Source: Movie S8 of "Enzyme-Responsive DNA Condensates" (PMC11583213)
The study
The authors build cell-free, membrane-less condensates from four-armed DNA nanostars joined by sticky ends. Each nanostar carries an anchor strand that can bind a chosen nucleic-acid substrate. They add enzymes acting on these substrates and follow the condensates by microscopy.

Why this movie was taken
It tests a second enzyme, uracil-DNA glycosylase (UDG, 25 U/mL), a repair enzyme that removes uracil bases from DNA. The condensate was loaded beforehand with a 14 nt DNA strand complementary to the anchor, containing four deoxyuridines and labelled with Atto 488 (shown in cyan). Fluorescence reports where the labelled strand is, not the enzyme or the nanostars. The three panels appear to be bright-field (left), epifluorescence (middle) and their overlay (right). Buffer with 10 mM MgCl2, pH 8.0, 30 °C. Printed clock 0 to 30 min, 31 frames, so about 1 min per frame; the exact moment of UDG addition relative to 0 min is not stated. Scale bar 10 µm.

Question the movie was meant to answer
With UDG present, does the distribution or amount of labelled strand in the condensate change, where and how fast, and does the condensate itself change?

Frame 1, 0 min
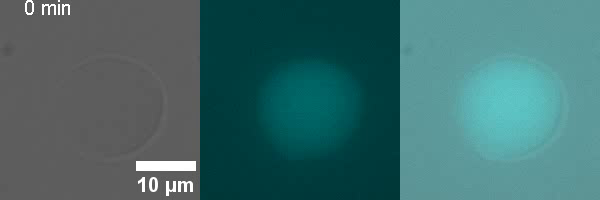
The condensate is a DNA droplet with no membrane: four-armed nanostars hold one another through reversible sticky-end pairing, and each presents an anchor strand. Nothing in the frame tests whether it still flows; in related four-armed nanostar condensates the network forms as a liquid while warm and stiffens on cooling (PMC13394533). The 14 nt Atto 488 strand is retained by base pairing with that anchor, so its fluorescence reports bound substrate plus any released strand that has not yet diffused out. UDG cuts the bond between uracil and its sugar, leaving an abasic site with the backbone intact. Removing up to four bases should cost the short duplex four A:U pairs, probably enough at 30 °C for the damaged strand to fall off and escape, still carrying its dye. The nanostar network should survive if it contains no uracil. The movie therefore tests whether a small repair enzyme can enter this dense phase, and whether it works from the surface inward or throughout.

At 0 min the condensate is loaded and intact: a smooth, round droplet about 17.5 µm across, as surface tension would have produced while it formed, with labelled strand throughout its interior. The signal fades gradually toward the edge and falls to half at a width of about 15 µm, which is what an evenly filled sphere of this size gives in epifluorescence, so the rim shows no depletion. No enzyme action can be inferred yet. Later dimming would also have to be weighed against photobleaching.

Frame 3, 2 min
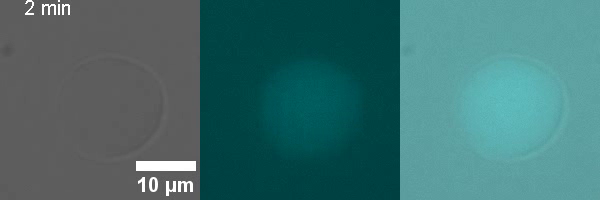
The condensate is already losing labelled strand, while the nanostar droplet that held it stays put. In two minutes its Atto 488 excess over the solution falls to about 60% of the starting value, with no lag, and the solution brightens in step with the loss. That pairing fits UDG removing uracils, weakening the strand's hold on the anchor and letting it diffuse out with its dye. Photobleaching would not brighten the solution, and a rise in illumination or display scaling would not dim the droplet at the same time, so release is by far the likelier reading.

The interior dims as a whole: the labelled region keeps its width of about 15 µm and its profile, so no front is moving inward. In this study's RNase H movies, filmed the same way, the labelled core visibly narrows within one to two minutes, so a depleted shell of that kind should have shown here. UDG, at roughly 25 kDa, therefore probably spreads through the network faster than it reacts. The bright-field outline keeps its size and roundness, so the sticky-end network shows no sign of dissolving as its cargo declines.

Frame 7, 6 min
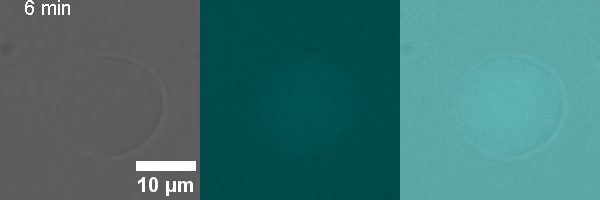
The condensate has now given up about three quarters of its labelled strand, leaving about 23% of the starting excess over the surrounding solution at 6 min. The Atto 488 signal declines minute by minute without a pause, halving about every two and a half minutes at first and slightly more slowly by the end. The solution brightens about as much again as in the first two minutes, still in proportion to what the droplet loses, which favours release over bleaching alone. One droplet could hardly brighten a large bath, so neighbouring condensates are probably unloading too.

The remaining signal still spans the same width and fades as a whole, with no bright core shrinking behind an emptied shell. This strengthens the case for UDG working throughout the network, since the RNase H movies of this study do show such a shrinking core. A 14-mer that no longer pairs should, by estimate, cross such a droplet in seconds to tens of seconds, so the minutes-long decline is probably set by uracil removal and unbinding. Rebinding to vacant anchors could slow it, because intact strand loading an empty condensate takes tens of minutes in a companion movie.

The droplet's outline stays round and equally large: the nanostars keep their sticky-end bonds while their anchors empty.

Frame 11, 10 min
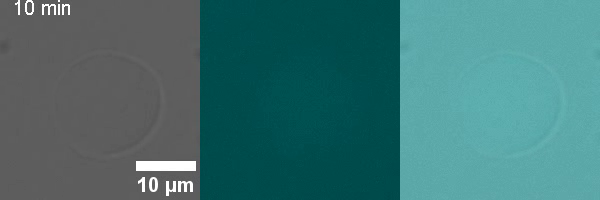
The condensate sheds roughly half of what was left: its excess of labelled strand falls from about 23% of the starting value at 6 min to about 12% at 10 min, a barely visible haze. Each minute now removes less signal than in the opening minutes, as expected when UDG and unbinding draw on a shrinking pool of intact, anchor-bound strand. The last haze is as wide as the loaded region was at the start, about 15 µm, so there is still no sign of an inward-moving front.

The solution brightens only slightly more and levels off by 9 to 10 min, as the droplet runs short of strand to release. Near-equal signal inside and outside does not mean the droplet is free of strand: released, still-labelled 14-mers can probably diffuse back in, but no longer bind well enough to accumulate.

The droplet keeps its round outline and size, so losing nearly nine tenths of its cargo has not visibly weakened the sticky-end network.

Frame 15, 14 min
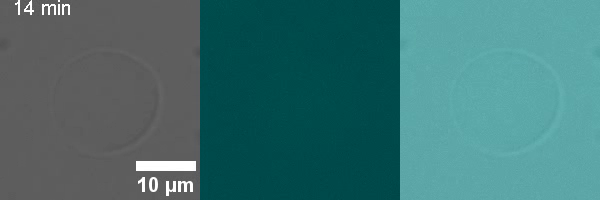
The condensate empties almost to the detection limit: the last central haze of labelled strand drops from about 12% to about 4% of the starting excess, and by 14 min the eye can hardly tell the droplet's interior from the surrounding solution. No bright core or patch is left behind, so no sizeable share of the substrate seems to be shielded from UDG deep in the network. The few per cent still in excess could be bound strand awaiting the enzyme. The solution stops brightening at about 10 min and begins to dim slightly, so bleaching or loss of free strand into the wider bath may contribute to this final step, but the droplet fades faster than the solution does.

The interior does not become darker than its surroundings either. Released 14-mers are therefore probably not strongly excluded from the nanostar network, although out-of-focus light from the solution would hide modest exclusion.

The droplet stays round and the same size, so the sticky-end bonds holding the nanostars together outlast nearly all the cargo.

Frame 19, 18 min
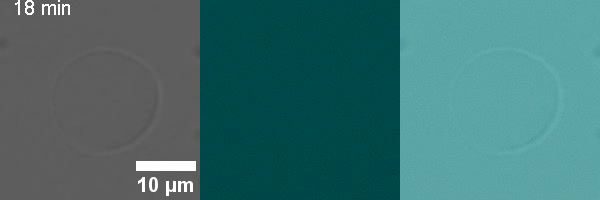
The condensate nears a plateau: from 14 to 18 min the last few per cent of its excess labelled strand shrinks to about 2%, close to the limit of detection, and none visibly re-accumulates. Its vacated anchors are probably still able to pair with an intact complement, so the lack of recapture would fit strand that has lost uracils and can no longer bind stably. Four minutes is a weak test, however: in a companion movie without enzyme, intact strand needs about ten minutes to become visible in an empty condensate and about 50 min to fill it. Damage to the anchors themselves would look the same here, but UDG should spare them if they contain no uracil.

The solution is now dimming slowly and steadily, inside and outside the droplet alike. That would fit bleaching or dilution of free dye-labelled strand into the bath, rather than further unloading.

The droplet keeps its round outline and its diameter of about 17.5 µm, so several minutes after emptying, the nanostar network shows no delayed swelling, shrinkage or dissolution.

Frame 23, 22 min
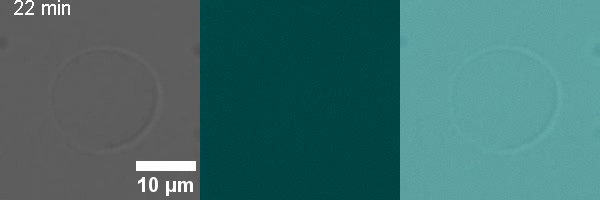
The condensate remains unloaded and intact from 18 to 22 min, with no visible change in how labelled strand is distributed. Its interior matches the solution in Atto 488 signal to within 1 to 3% of the starting excess, so the near-empty state has now lasted about eight minutes. That persistence is what base removal predicts: UDG cannot put uracil back, so strands carrying abasic sites should stay poor partners for the anchors. It is not decisive on its own, because intact strand also loads slowly, over tens of minutes in a companion movie, and dilution into the bath would slow reloading further.

The even dimming of the whole field continues and is now plain, having undone about half of the solution's earlier rise. Because it is the same inside and outside the droplet, it probably reflects bleaching, a small drift in illumination or focus, or dilution of free dye-labelled strand, and it says nothing about further UDG activity.

The droplet's outline stays round and the same size, so the nanostars' sticky-end bonds still show no delayed weakening.

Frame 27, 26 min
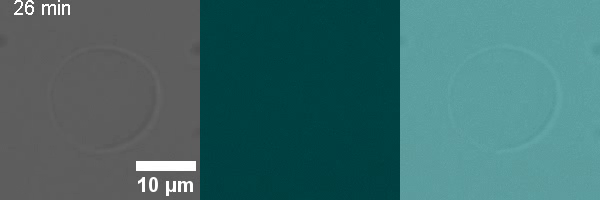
The condensate shows no visible change from 22 to 26 min: it stays empty of detectable labelled strand and structurally intact. Its interior still matches the surrounding solution in Atto 488 signal, so the unloaded state has now lasted about twelve minutes. With no contrast left, these frames cannot show whether UDG is still removing uracils from strand in solution or has run out of substrate.

The faint dimming of the whole field continues equally inside and outside, so bleaching or an illumination drift remains more likely than any change in binding.

The droplet keeps its round outline and diameter, its edge varying no more than it does between neighbouring frames. The sticky-end bonds therefore outlast the cargo by many minutes, as expected if UDG finds no uracil in the nanostars. Slow breakage of the released strands at their abasic sites is possible, but would be invisible here.

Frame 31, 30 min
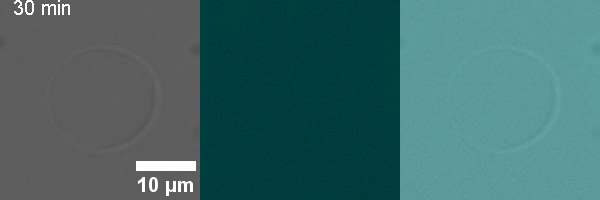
The condensate ends the movie nearly as it has been since about 14 min: emptied of detectable labelled strand, yet still a round droplet of about 17.5 µm. From 26 to 30 min its interior matches the solution in Atto 488 signal, and only the even dimming of the whole field continues. The solution has now fallen back almost to its level at 0 min, probably through bleaching, illumination drift or dilution of free strand; the same rise and fall appears in this study's RNase H movies, so it is not special to UDG.

Over 30 min, then, the nanostar network keeps its shape while its cargo leaves, about three quarters of it by 6 min and nearly nine tenths by 10 min, consistent with UDG weakening the cargo's pairing but not the sticky ends.

Strand that unbinds spontaneously could in principle be processed outside, since UDG acts on single strands as well as on U:A duplexes (PMC9920732). Companion movies make that a minor route: without UDG, a loaded condensate holds its strand, and with RNase H alone what is probably the uracil strand stays in its inner compartment, undimmed for two hours. UDG therefore probably acts on strand inside the droplet, although labelled enzyme would be needed to see it there.

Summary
The condensate is a membrane-less DNA droplet: nanostars hold one another through reversible sticky-end pairing, while anchor strands separately retain the uracil-containing, Atto 488-labelled 14-mer. UDG removes uracil bases but leaves the backbone and dye in place, so lost base pairs should loosen the strand's hold on the anchor and let it diffuse away. At 0 min the droplet is loaded throughout. Its excess signal over the solution falls at once, to about 60% at 2 min, 23% at 6 min, 12% at 10 min and 4% at 14 min, while the solution brightens in proportion until about 10 min. The loss slows as the bound pool shrinks, and the labelled region fades as a whole, keeping its width of about 15 µm through the first 10 min. From 14 to 30 min the last few per cent fade and no strand re-accumulates, while the whole field dims evenly until the solution is almost back at its starting level, probably through bleaching, illumination drift or dilution. The droplet stays round and about 17.5 µm wide throughout, so the sticky-end network outlasts its cargo, as expected if the nanostars contain no uracil.

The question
Largely answered. The amount of labelled strand in the condensate clearly falls: about 77% of the excess is gone by 6 min and about 96% by 14 min. The solution brightens in step with the loss, which favours release over bleaching. The loss is broad, with no inward front, although the same kind of imaging does show a narrowing core in this study's RNase H movies. The condensate itself keeps its shape and size from 0 to 30 min. This movie alone has no enzyme-free control, but companion movies supply one: a loaded condensate without UDG keeps its strand to 120 min, and with RNase H alone what is probably the uracil strand stays in place for two hours. UDG is therefore the probable cause, acting mainly inside the droplet. The enzyme is unlabelled, and exposure settings may differ between movies, so its position is inferred and not seen.

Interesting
First, the droplet dims without a visible front, whereas RNase H at 50 U/mL eats inward and leaves a shrinking core. UDG at 25 U/mL probably reacts more slowly than it spreads, while RNase H reacts faster than it spreads. I am fairly sure of the contrast, less of its cause. Varying the dose of each enzyme and the droplet size would test this: a high UDG dose or a large droplet should bring a front back.

Second, the solution brightens by a nearly constant fraction of what the droplet loses, then falls almost to its starting level by 30 min. Neighbouring droplets probably release strand together, after which dye bleaches, dilutes or the illumination drifts. I am sure of the rise and fall, which also occurs in the RNase H movies, but not of the reason for the fall. A free-dye control and sampling of the bath would help.

Third, emptying the anchors leaves droplet diameter unchanged to within about 1%, so the bound cargo probably contributes little to the network's cohesion or swelling. I am confident of the size, but softening without a change in size would be missed. Photobleaching recovery of labelled nanostars, before and after unloading, would reveal it.

